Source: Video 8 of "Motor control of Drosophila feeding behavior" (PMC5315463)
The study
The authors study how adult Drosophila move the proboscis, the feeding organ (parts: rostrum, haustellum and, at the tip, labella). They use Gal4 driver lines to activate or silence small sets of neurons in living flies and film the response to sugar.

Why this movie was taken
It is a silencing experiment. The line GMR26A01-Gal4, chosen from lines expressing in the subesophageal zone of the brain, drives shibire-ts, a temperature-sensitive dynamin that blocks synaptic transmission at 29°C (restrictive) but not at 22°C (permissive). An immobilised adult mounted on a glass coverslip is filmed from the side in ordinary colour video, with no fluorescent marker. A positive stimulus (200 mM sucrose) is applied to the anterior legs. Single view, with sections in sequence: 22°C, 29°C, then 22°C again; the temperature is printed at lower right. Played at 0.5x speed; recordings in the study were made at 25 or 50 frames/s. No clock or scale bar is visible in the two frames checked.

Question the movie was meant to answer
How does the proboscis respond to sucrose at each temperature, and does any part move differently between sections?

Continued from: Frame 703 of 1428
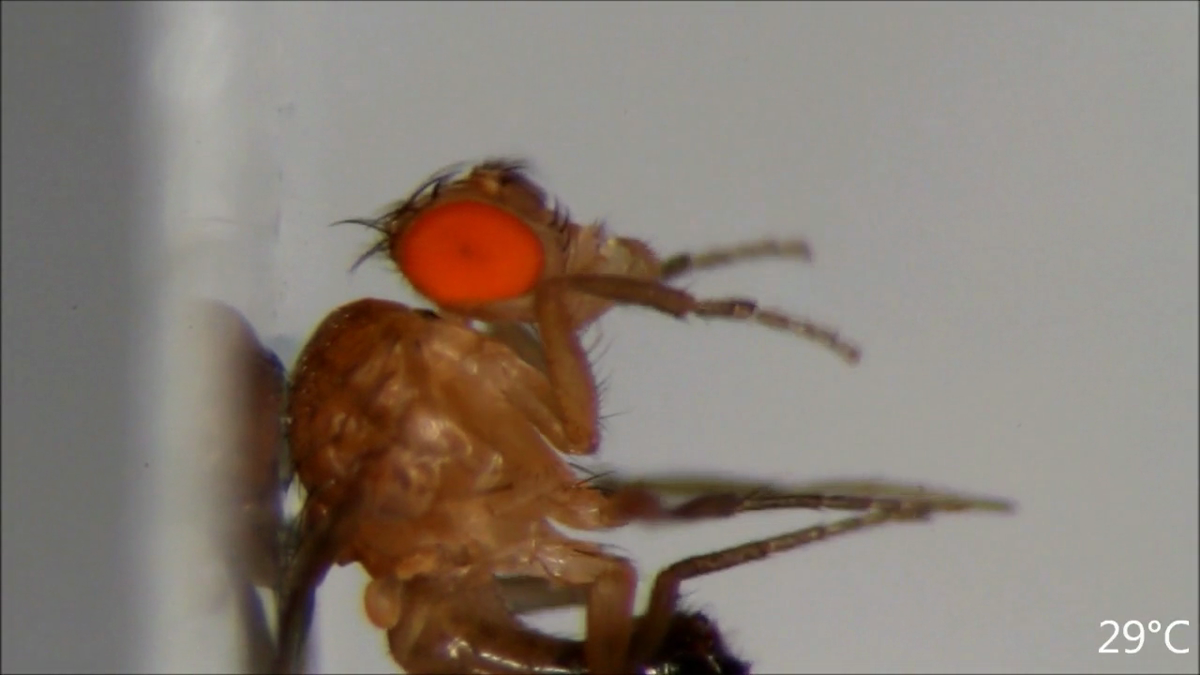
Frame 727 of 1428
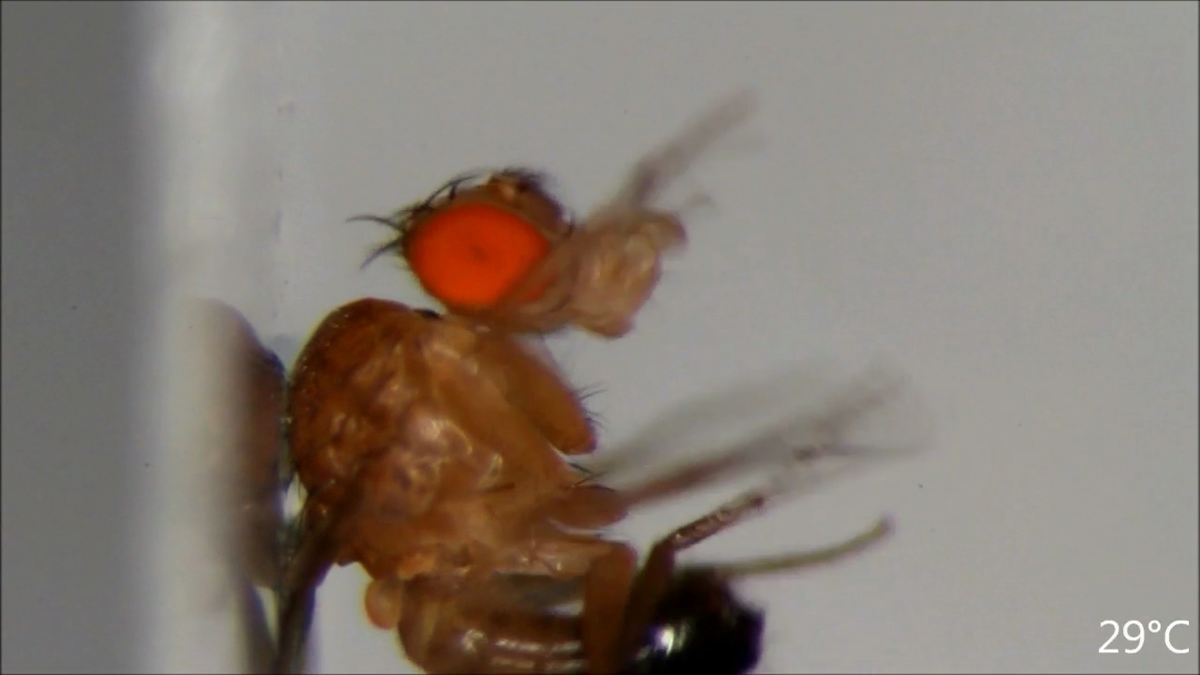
The silenced fly breaks its pause with a second body-wide motor bout, and the rostrum again swings out while the haustellum stays folded. For about 16 movie frames the foreleg tarsi droop slowly and the rostrum creeps a little further in; then, within a few frames, the forelegs sweep up, the other legs kick and the rostrum pushes forward. The abdomen tip also curls in. Rostrum and legs starting together a second time, with no stimulus in view, strengthens the idea that a shared arousal or struggle signal, perhaps sustained by residual sugar, reaches the rostrum motor neurons.

The foreleg has left the underside of the proboscis, exposing the probable rostrum-haustellum corner, from which the haustellum turns up toward the raised labella. Obstruction from below therefore cannot explain the fold, which again fits missing haustellum extension when GMR26A01 neurons are silent. The 22°C baseline offers a fair comparison: there too the forelegs swept up past the eye after the source had left, and the haustellum was fully open each time.

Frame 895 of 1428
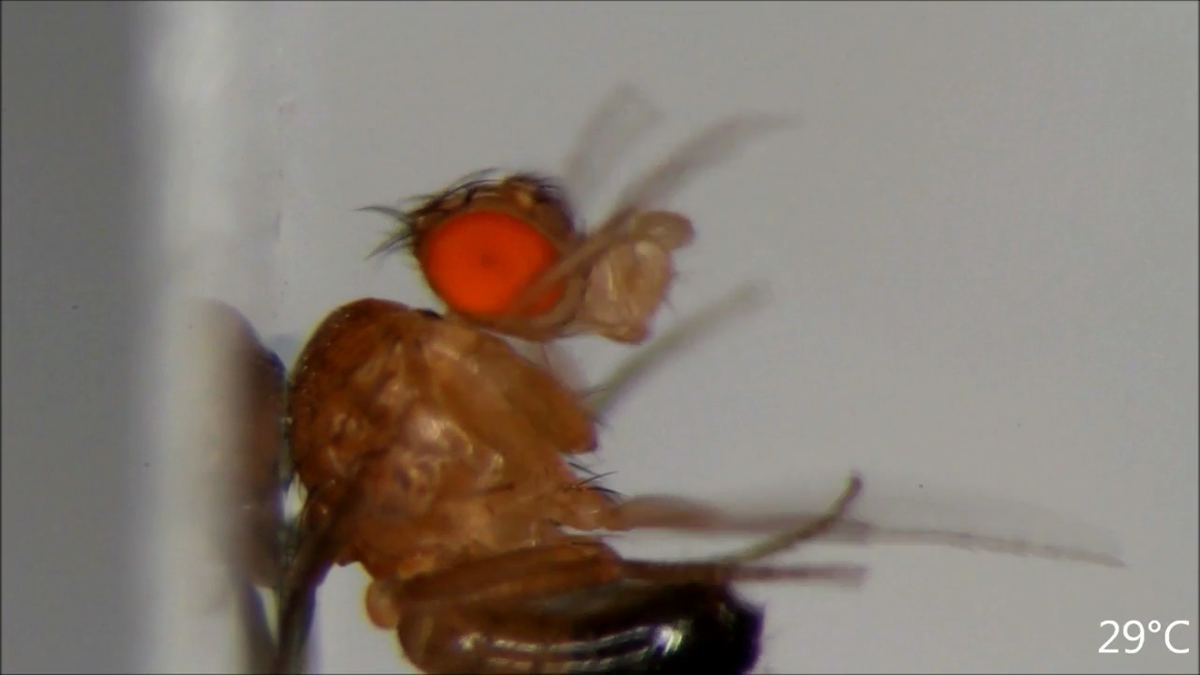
The silenced fly goes on cycling its rostrum out and in, and its haustellum does not open forward in any of the cycles. The rostrum is thrust out about eight times in this interval, at uneven spacings of roughly 12 to 35 movie frames. Each thrust is abrupt, taking only a few frames, and the return to a short lobe is often slower, as if a brief burst of extensor drive were followed by fading tone or recoil. In each long protrusion the rostrum ends in the same lower corner, with the haustellum doubled upward and the labella raised in front of the face. Rostrum motor output therefore persists, while haustellum extension still appears missing, consistent with blocked GMR26A01 output.

The swings track the body-wide bouts: the rostrum is usually out when the head tips forward and the forelegs are raised and sweeping, and in when a foreleg is bent under the head. A shared arousal signal would explain this, and the 22°C beats had the same partnership of head, legs and proboscis, but the bent leg could also push the rostrum in. The abdomen is curled higher in the later protrusions, so body-fluid pressure might help. With no stimulus visible, these cycles may be an after-response to residual sugar or part of a struggle.

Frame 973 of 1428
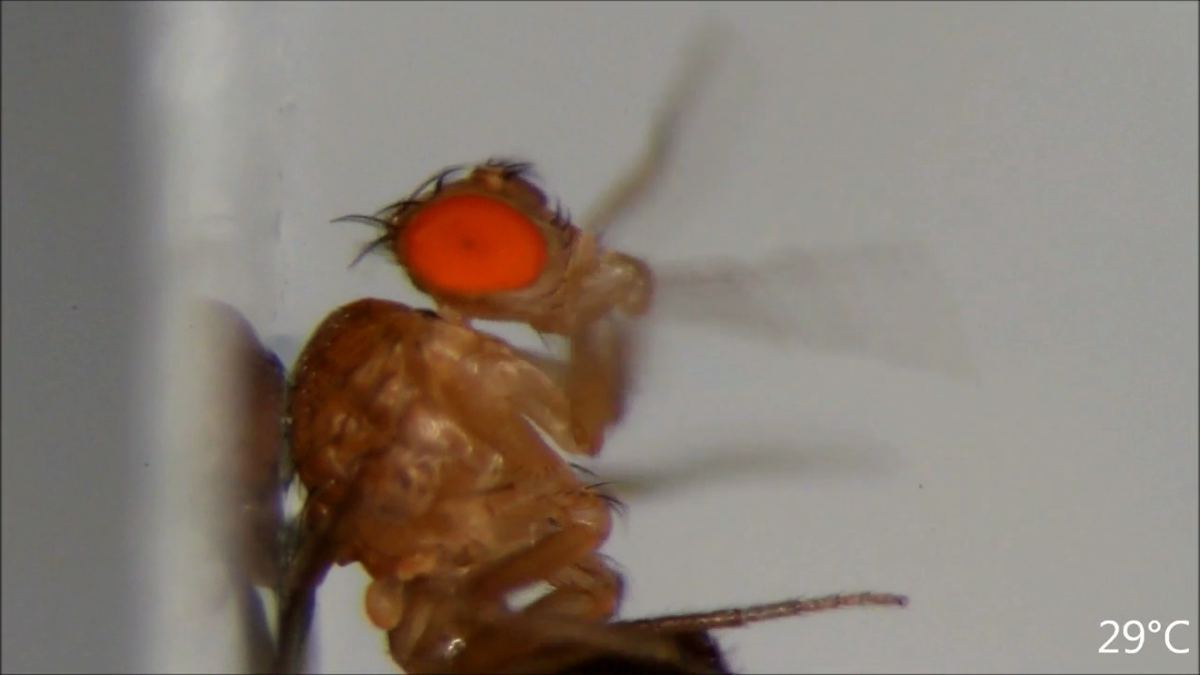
The silenced fly keeps its rostrum mostly out through about 55 movie frames of vigorous kicking, then begins to withdraw it, and the haustellum never unfolds forward. The protrusion is interrupted once, when a foreleg bends under the head and the rostrum draws partly in for a few frames; it then thrusts out again with the head tipped further forward than at any time in this section. In that last thrust the haustellum lifts furthest from the rostrum, yet the angle between them stays sharp, roughly 60°, where at 22°C the two segments lay almost in line. So some slack or residual drive at this joint is possible, but not a working extension.

Over about the next 20 frames the rostrum draws in to a shorter lobe while the forelegs are still sweeping fast, so its output is not simply locked to leg activity. Its extensor drive may have faded, or retractors engaged. However, a bent foreleg comes up from below to meet the lobe as it shortens, and the head tilts up and back, so a push from the leg remains plausible. The abdomen also drops, which still allows a contribution from falling body-fluid pressure. No stimulus is visible, so this is not a direct test of sugar response.

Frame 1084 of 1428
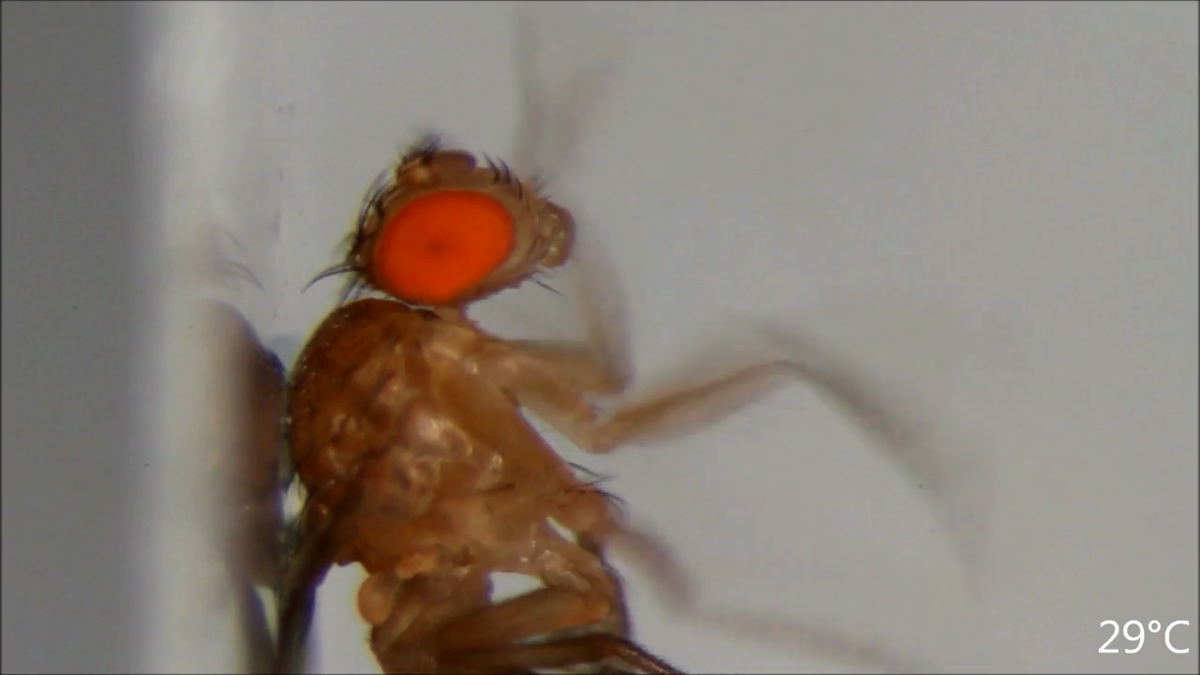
The silenced fly now stows its rostrum more deeply and keeps it in while its legs go on kicking, so proboscis drive separates more clearly from leg drive. The pale lobe shortens mostly over the first third to half of the interval, then stays as a small knob close to the face in the later views, although foreleg sweeps partly cover it. Extensor drive to the rostrum has probably faded, with retractors or recoil folding it. This needs no GMR26A01 output if the block is holding.

The leg-push explanation weakens: partway through, the retracting lobe stands clear of the forelegs, with open space beneath it. The earlier idea that one arousal signal drives rostrum and legs together also weakens, since vigorous sweeping no longer brings protrusion. The head tilts progressively up and back and the abdomen sinks lower, so posture or reduced body-fluid pressure could still help. With no stimulus visible, retraction here is not evidence of a lost sugar response.

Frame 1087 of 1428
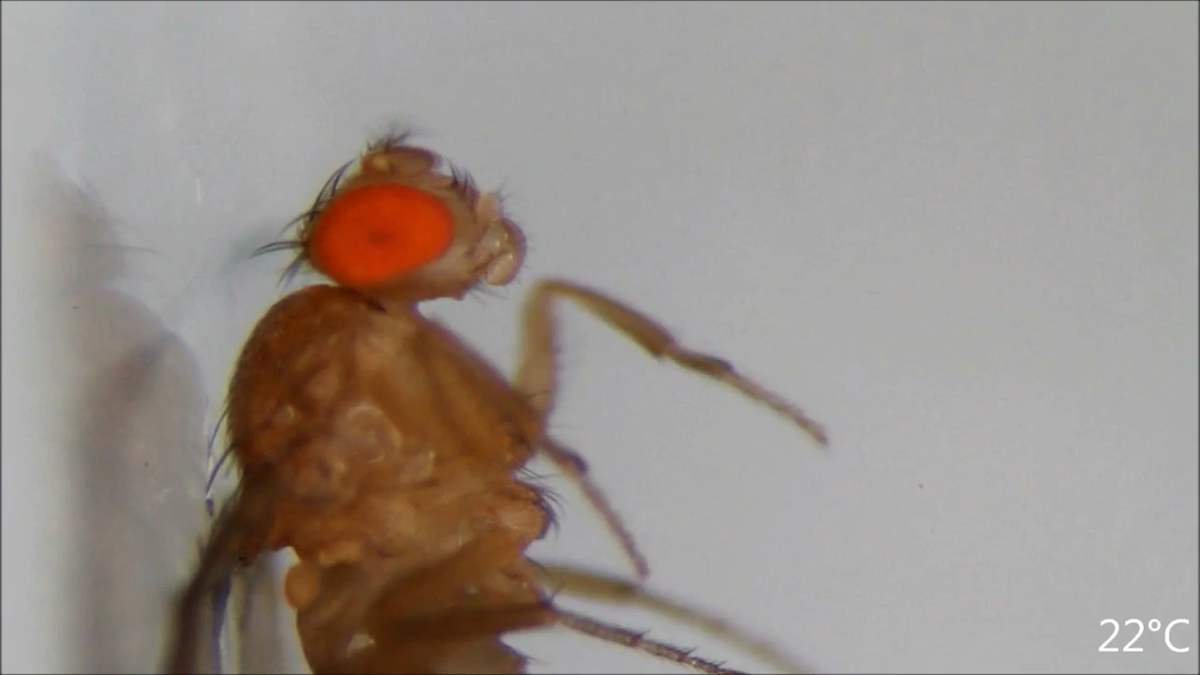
The movie cuts here to the second 22°C section, so the fly's changed pose and quieter legs are a new starting point rather than the end of its last retraction. Cooling should let shibire-ts dynamin fold back into a working form, so GMR26A01 neurons can recycle vesicles and transmit again. The block is known to be reversible, but the movie does not show how long the fly has been cool.

The fly looks quiet: both foreleg tarsi hang sharp, where they were sweeping at 29°C, and no rostrum or haustellum reaches out from the head. The calm may reflect the lower temperature, restored transmission or simply a pause between bouts.

The small rounded pale lobe at the front of the face is the stowed proboscis, with the palp showing just above it; the antennae lie further up, at the top of the head in this view. The feeding organ is therefore folded almost as deeply as it was at the end of the 29°C section. No stimulus is visible, so recovery of haustellum extension remains untested.

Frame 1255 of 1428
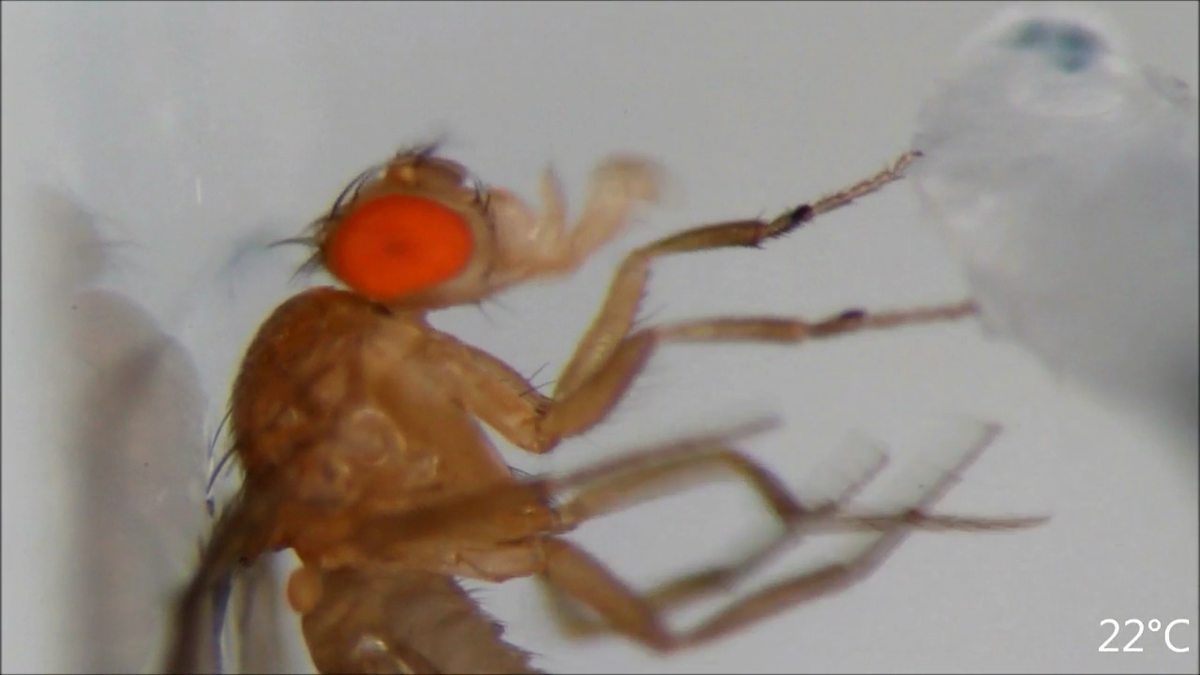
With transmission presumably restored by cooling, the fly again turns leg taste into a full reach. One foreleg tarsus rests at the edge of the sugar source for nearly 20 movie frames with the proboscis still stowed. Then the other foreleg swings up to the source and, within about nine frames, the rostrum comes out and the haustellum opens forward, carrying the labella about 1.9 to 2 eye lengths from the eye's centre. The return of this joint movement in the same fly argues against injury or fatigue at 29°C and supports a reversible loss when GMR26A01 neurons are silent. Heat alone is an unlikely cause: in a companion movie, a fly with another line (GMR81B12) silenced by the same method still opens its haustellum at 29°C.

While the tarsi stay on the sugar, the rostrum remains out and the haustellum cycles: about seven times it folds up with the labella raised, and after each of the first six it reopens forward or obliquely down. The forelegs barely move during this, so proboscis muscles probably drive the cycle, perhaps as repeated attempts to reach food.

The haustellum ends partly refolded and raised, so upward-tipped labella alone are not a sign of silencing; the missing forward opening is the better one.

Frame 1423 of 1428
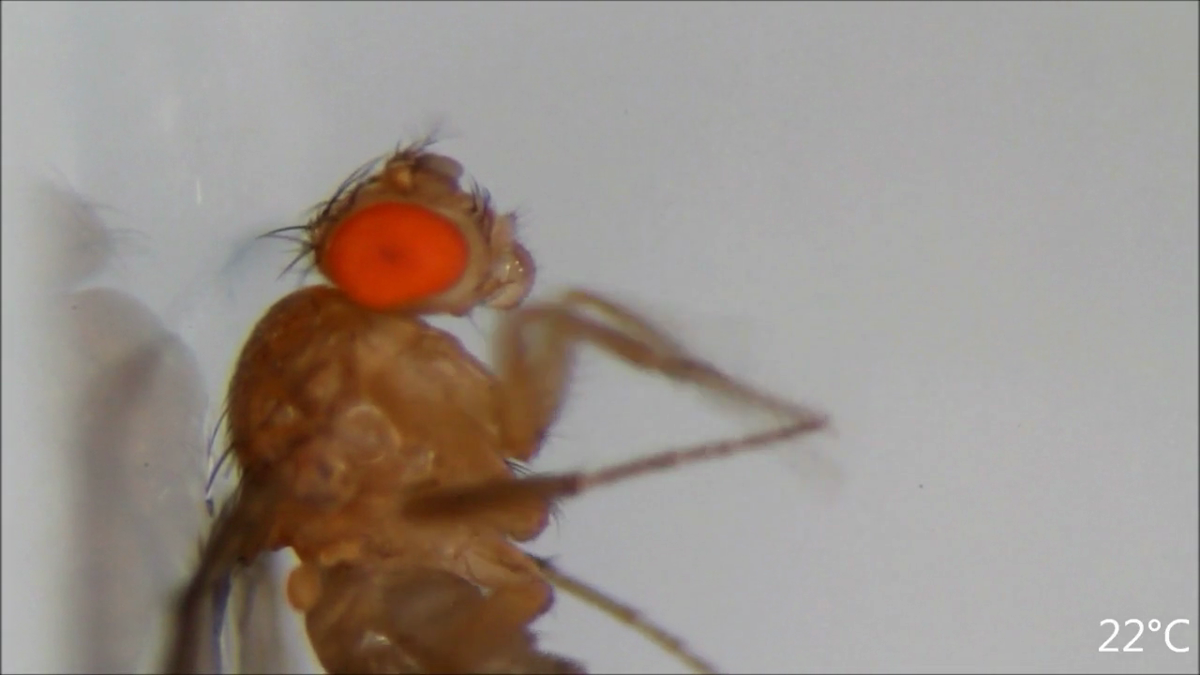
With transmission presumably restored, the fly keeps folding and reopening its haustellum, then stows the proboscis. The rostrum stays out as the haustellum straightens about seven times, roughly every 12 to 18 movie frames, with the labella raised between reaches. The doubled-up pose resembles the one at 29°C, so it belongs to the normal cycle; what was missing under silencing was the reopening. This fits GMR26A01 neurons being needed for haustellum extension, directly as its motor neurons or through them. In a companion movie, warming a fly whose GMR26A01 neurons carry the heat-activated channel TrpA1 opens the haustellum while the rostrum stays back, which is the converse result.

All but the last of these reaches occur with the foreleg tarsi on sugar. The last comes just as the source leaves, with the forelegs dropping clear below, so residual sugar or lingering brain activity probably sustains muscle drive. Within the next 30 or so movie frames both joints fold, leaving a short lobe that shrinks a little further to its starting depth while the forelegs keep moving. Extensor drive has probably faded, with retractors or recoil completing withdrawal. Forelegs meeting other legs may be grooming, perhaps clearing sugar from the tarsi.

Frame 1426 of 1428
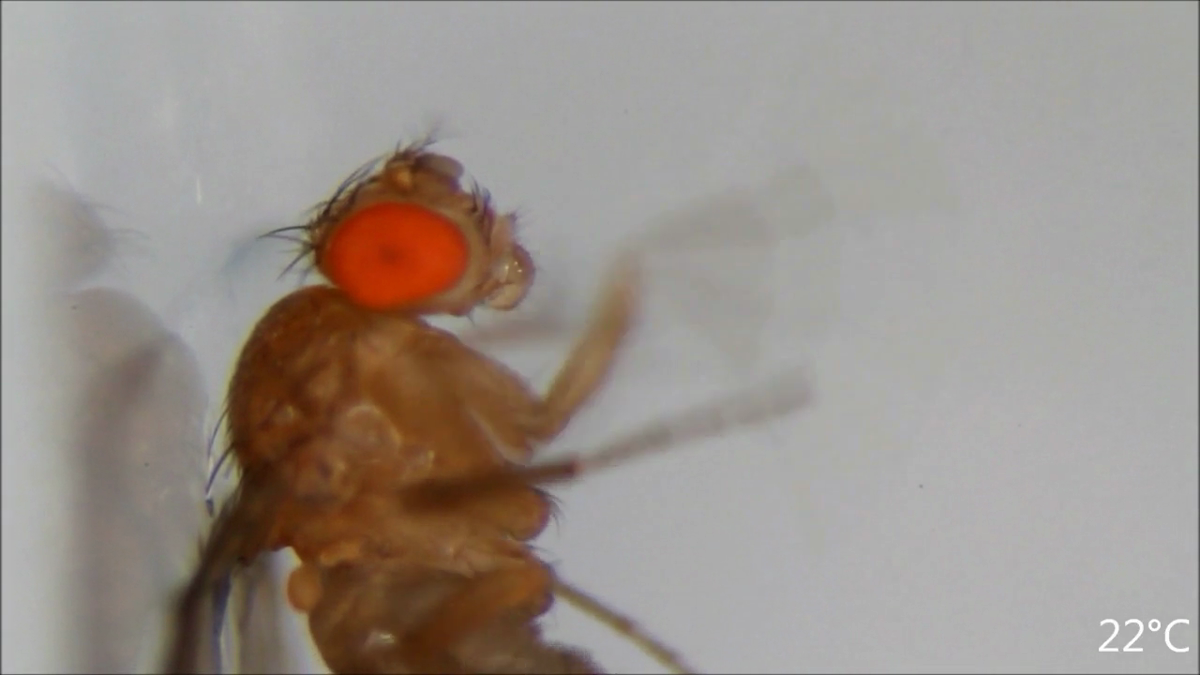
The fly keeps its proboscis in while its legs abruptly change action, so leg drive and proboscis drive separate at 22°C too. Within three movie frames the forelegs break their tip-to-tip contact with the leg below: one femur swings up and forward at its base and the segments beyond it smear into a broad fan. The lower leg's tarsus also blurs, although its thicker proximal segment barely moves. Such a sudden release could end a rubbing stroke or begin a kick; so short a view cannot settle the grooming idea.

The short lobe at the face, the folded proboscis with the palp just above it, does not change as the forelegs clear it, so the legs were not holding it in. Extensor drive has probably ended, with retractors or elastic recoil keeping the joints folded. The lobe matches the one at the start of this section, before the sugar arrived, so the feeding organ has returned to its resting depth.

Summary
Sugar-sensing neurons in the leg bristles drive, through the subesophageal zone, motor neurons that swing out the rostrum and unfold the haustellum to carry the labella to food. At 22°C (frames 94–406), the stowed fly touches the stimulus (about 139), swings out its rostrum (169–172) and then opens its haustellum (by 178). It beats the extended proboscis in step with head and forelegs long after the source has left (to about 295), then folds back smoothly but incompletely (298–350). At 29°C (409–1084), shibire-ts should block GMR26A01 output. The legs reach the sugar (about 469) and the rostrum emerges within about ten frames (481), then jerks outward repeatedly, but the haustellum stays doubled up (to 664). After the source leaves, the rostrum is thrust out many more times (691–952), then withdraws while the legs continue (by 1084). Back at 22°C (from 1087), sugar again evokes a full reach (1138–1144). The haustellum refolds and reopens over a dozen times (to 1336), then the proboscis is stowed (by 1423). Rostrum drive, haustellum extension and leg movement are thus partly separable.

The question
The movie answers this clearly for the visible movements, and partly for cause. At 22°C sucrose evokes rostrum protrusion with forward haustellum extension, taking the labella about 1.9–2.1 eye lengths from the eye's centre. At 29°C the rostrum moves, but no frame checked (every third) shows the haustellum opening, despite about 190 frames of sugar contact; the labella reach at most about 1.6 eye lengths. Frames 691, 763 and 895 show the folded joint best. Two companion movies strengthen the case: a fly with GMR81B12 silenced by the same method opens its haustellum at 29°C, so heat alone is unlikely to explain the loss, and warming a GMR26A01 > TrpA1 fly opens the haustellum with the rostrum held back. Recovery supports a reversible need for GMR26A01 output. In a third, activating GMR26A01 neurons with the cholinergic ones excluded (chaGal80) still opens the haustellum, which favours its motor neurons. In other work, one motor neuron type extends the haustellum and silencing it virtually abolishes the movement [PMC7316511]; whether it is the cell silenced here, the movie cannot show. This is one fly, and the view cannot show whether the labella part.

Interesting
1. The silenced fly still repeats its effort: the rostrum jerks outward about nine times on sugar (496–658), roughly every 12–25 frames, while the haustellum at 22°C reopens roughly every 12–18 (1144–1336). The rhythm probably does not need GMR26A01 output; these neurons may only relay it to the haustellum. The return 22°C footage refreshes only every four frames, so the periods are rough. Test: high-speed filming of both joints, with and without silencing, and imaging of the motor neurons.

2. After the source leaves, head tipping, foreleg sweeps and proboscis thrusts go together, at 22°C (178–295) and at 29°C (691–952). Residual sugar, arousal or struggling could drive this, and legs or body pressure may push the proboscis. The coupling is not fixed, since the rostrum later stays in during kicking (by 1084). Test: repeat with water, with forelegs removed, and with the head fixed.

3. The proboscis can withdraw during presumed silencing (664–682, 955–1084), so retraction probably does not need GMR26A01 output. In other work silencing some retractor motor neurons impairs retraction [PMC7316511], so active muscle is likely, with recoil possible; confidence is moderate because block completeness is unknown. Test: silence retractor motor neurons with the legs restrained.

